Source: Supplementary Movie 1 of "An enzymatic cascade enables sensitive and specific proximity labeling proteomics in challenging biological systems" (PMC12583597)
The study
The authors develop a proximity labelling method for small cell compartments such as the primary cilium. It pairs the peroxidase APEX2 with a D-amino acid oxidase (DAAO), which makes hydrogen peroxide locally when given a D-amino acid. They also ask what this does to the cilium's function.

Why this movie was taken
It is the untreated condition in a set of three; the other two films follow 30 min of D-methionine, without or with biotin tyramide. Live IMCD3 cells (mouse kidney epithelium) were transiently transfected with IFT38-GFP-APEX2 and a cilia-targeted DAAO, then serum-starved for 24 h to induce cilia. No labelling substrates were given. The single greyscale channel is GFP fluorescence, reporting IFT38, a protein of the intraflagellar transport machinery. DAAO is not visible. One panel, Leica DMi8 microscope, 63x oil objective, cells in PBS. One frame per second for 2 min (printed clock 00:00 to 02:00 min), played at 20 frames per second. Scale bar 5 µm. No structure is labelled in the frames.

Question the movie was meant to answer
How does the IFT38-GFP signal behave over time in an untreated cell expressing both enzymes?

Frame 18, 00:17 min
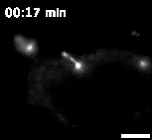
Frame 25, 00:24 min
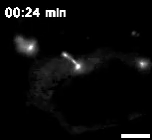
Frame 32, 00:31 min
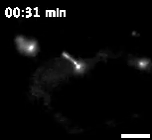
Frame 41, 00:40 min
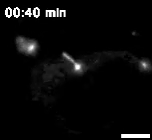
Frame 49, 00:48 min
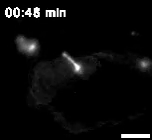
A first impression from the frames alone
Two slow, similar drifts of IFT38 clusters toward the base, about ten times slower than usual retrograde IFT. Seen: a spot stalled about 1.5 µm from the base creeps basally until about 35 s. A second cluster creeps from about 1.7 µm (74 s) to 0.9-1.0 µm (94 s). Both move at roughly 0.04-0.05 µm/s while the tip keeps its distance from the base, so whole-cilium tilt is a poor explanation. Established: IFT in IMCD3 cells runs at about 0.4-0.46 µm/s (PMC4171540). Inference: repeated stalling of dynein-2 trains, a slow zone refreshed by fast unresolved trains, or IFT38 held by something that itself creeps, such as a membrane swelling or a large cargo. The similar pace of the two drifts would favour one shared process. Overexpression of the fusion could also jam trains.

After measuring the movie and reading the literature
Ciliary transport clusters creep home very slowly
In one untreated kidney-cell cilium, two bright clusters of a transport protein crept back towards the cell at roughly a tenth of the published speed, while a cluster moving outward in the same cilium travelled several times faster.

What could not be tested comes first: the cause. There is one untreated cilium, no endogenous tag, no full-medium or 37 °C control, no fast imaging and no dynein-2 inhibition.

IFT trains carry material to the ciliary tip and dynein-2 brings them back; in IMCD3 cells both directions run at about 0.4-0.45 µm/s (PMC4171540). The first reader saw two IFT38 clusters creeping basally about ten times slower.

Both drifts are real. In a base-anchored kymograph, one cluster goes from 1.55 to about 0.7 µm between 14 and 34 s at 0.05 µm/s; another waits at 1.6 µm for six seconds and then reaches 0.96 µm by 95 s at 0.034 µm/s. Speeds agree from the base, from the tip and in image coordinates, so tilt or drift cannot explain them. The paces differ by up to two-fold, and creeping is not confined to the proximal half: a fainter ridge moves from 2.5 to 2.0 µm at 34-50 s. It may be the same cluster as the second drift, but an outward train crosses it at 60-69 s and identity is lost.

That train is an internal clock. It runs outward at about 0.25 µm/s by line search in the same cilium. The two treated IFT films show outward events too, at 0.25-0.35 µm/s by line search but only 0.12 by peak tracking. Slow inward creep appears in 5 of 7 stretches in Movie 2 and as very slow tracks in Movie 3, whose polarity I inferred; these stretches were chosen by eye.

Five outward lines and no fast inward line pass the shuffle threshold. This is weaker than it sounds: injected inward trains passed in the main film and Movie 3 but failed in Movie 2, and trains below about 2-3 standard deviations would be missed. Space-time correlation favours inward motion only slightly.

I read this as slow inward movement of bright clusters, perhaps due to the transiently expressed fusion or PBS imaging. A slow, overloaded subset beside unseen normal trains is a serious rival. A creeping membrane swelling has no visible support.

The paper reports no IFT speed in the passages read, only no obvious difference between conditions; Fig. 2 shows no IFT. Known work covers normal speeds, faster anterograde than retrograde transport and stalled trains in algae. What is left as new is the very slow inward pace in one untreated cilium. Ten open-literature searches found no match. Imaging at 5-10 frames/s, 37 °C, in full medium with an endogenous tag would decide it.

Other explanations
1. A slow or stalled subset of trains (heavy cargo or aggregated fusion protein) beside normal but dim, unresolved inward trains: 35%. For: drift 2 sits still for 6 s before creeping; inward trains below about 2-3 SD contrast would be missed. Against: no such train is seen.
2. IFT38 held at a membrane swelling or other structure that itself creeps: 8%. For: the pace is unlike a motor. Against: spots look narrow and on axis. No membrane marker, so untested.
3. A zone refreshed by fast trains, or aliasing at 1 Hz: 4%. Against: smooth frame-to-frame tracks in 20-26 frames. Not directly tested; needs faster imaging.
4. Tilt, bending, stage or focus drift: 3%. Against: same speed from base, from tip and in image coordinates. No z-stack. Focus or length does change after about 95 s, so later frames were not used.
A purely proximal slow zone is not favoured: creep is also seen from 2.48 to 2.03 µm, outside the proximal half.

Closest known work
Nearest opened: PMC4171540. Same cell type; five stable IFT-related markers go 0.40-0.45 µm/s out and 0.39-0.46 in, earlier reports 0.3-0.7; overexpressed GFP-ICK moves in at 0.36. Left as new: bright clusters going in at 0.03-0.055 µm/s, in one untreated cilium with an IFT38 fusion.
PMC11112123 (passages): IFT88 in IMCD3 by TIRF; anterograde is faster than retrograde and used to assign direction. Same sense of asymmetry; numbers not in the passages read.
PMC3736543 (passages): IFT88 foci in IMCD3; no slow class in the passages.
PMC3679542 (passages): Chlamydomonas trains pause when membrane cargo sticks to glass; stalled IFT trains are a known kind of event, but not this creep.
PMC5451262 (passages): IMCD3 recruitment at the base.
PMC6211827 (passages): dynein-2 subunit knockouts; no comparable speed in the passages.
PMC11770126 (not opened, abstract only): train stoppages without tubulin detyrosinase in Chlamydomonas.

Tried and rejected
Whole-cilium movement: rejected by base, tip and image coordinates. Exact repeat frames: none, every frame difference is non-zero. Outward-train peak tracking: jumped to the slow spot, had too few points in the main film and gave 0.12 µm/s in Movies 2 and 3; line-search speeds are preferred but the conflict stands. Energy-velocity spectrum: broad, weak direction bias, and its block null mostly tests persistence. Tip-spot track over 27-55 s gave +0.009 µm/s, as it locked on the tip itself. 'Two drifts in a proximal zone' was weakened by the longer tracks. Shift of the tip cluster after 95 s set aside because the cilium shortens. Positive control in Movie 2 failed, so that film's inward negative was dropped.

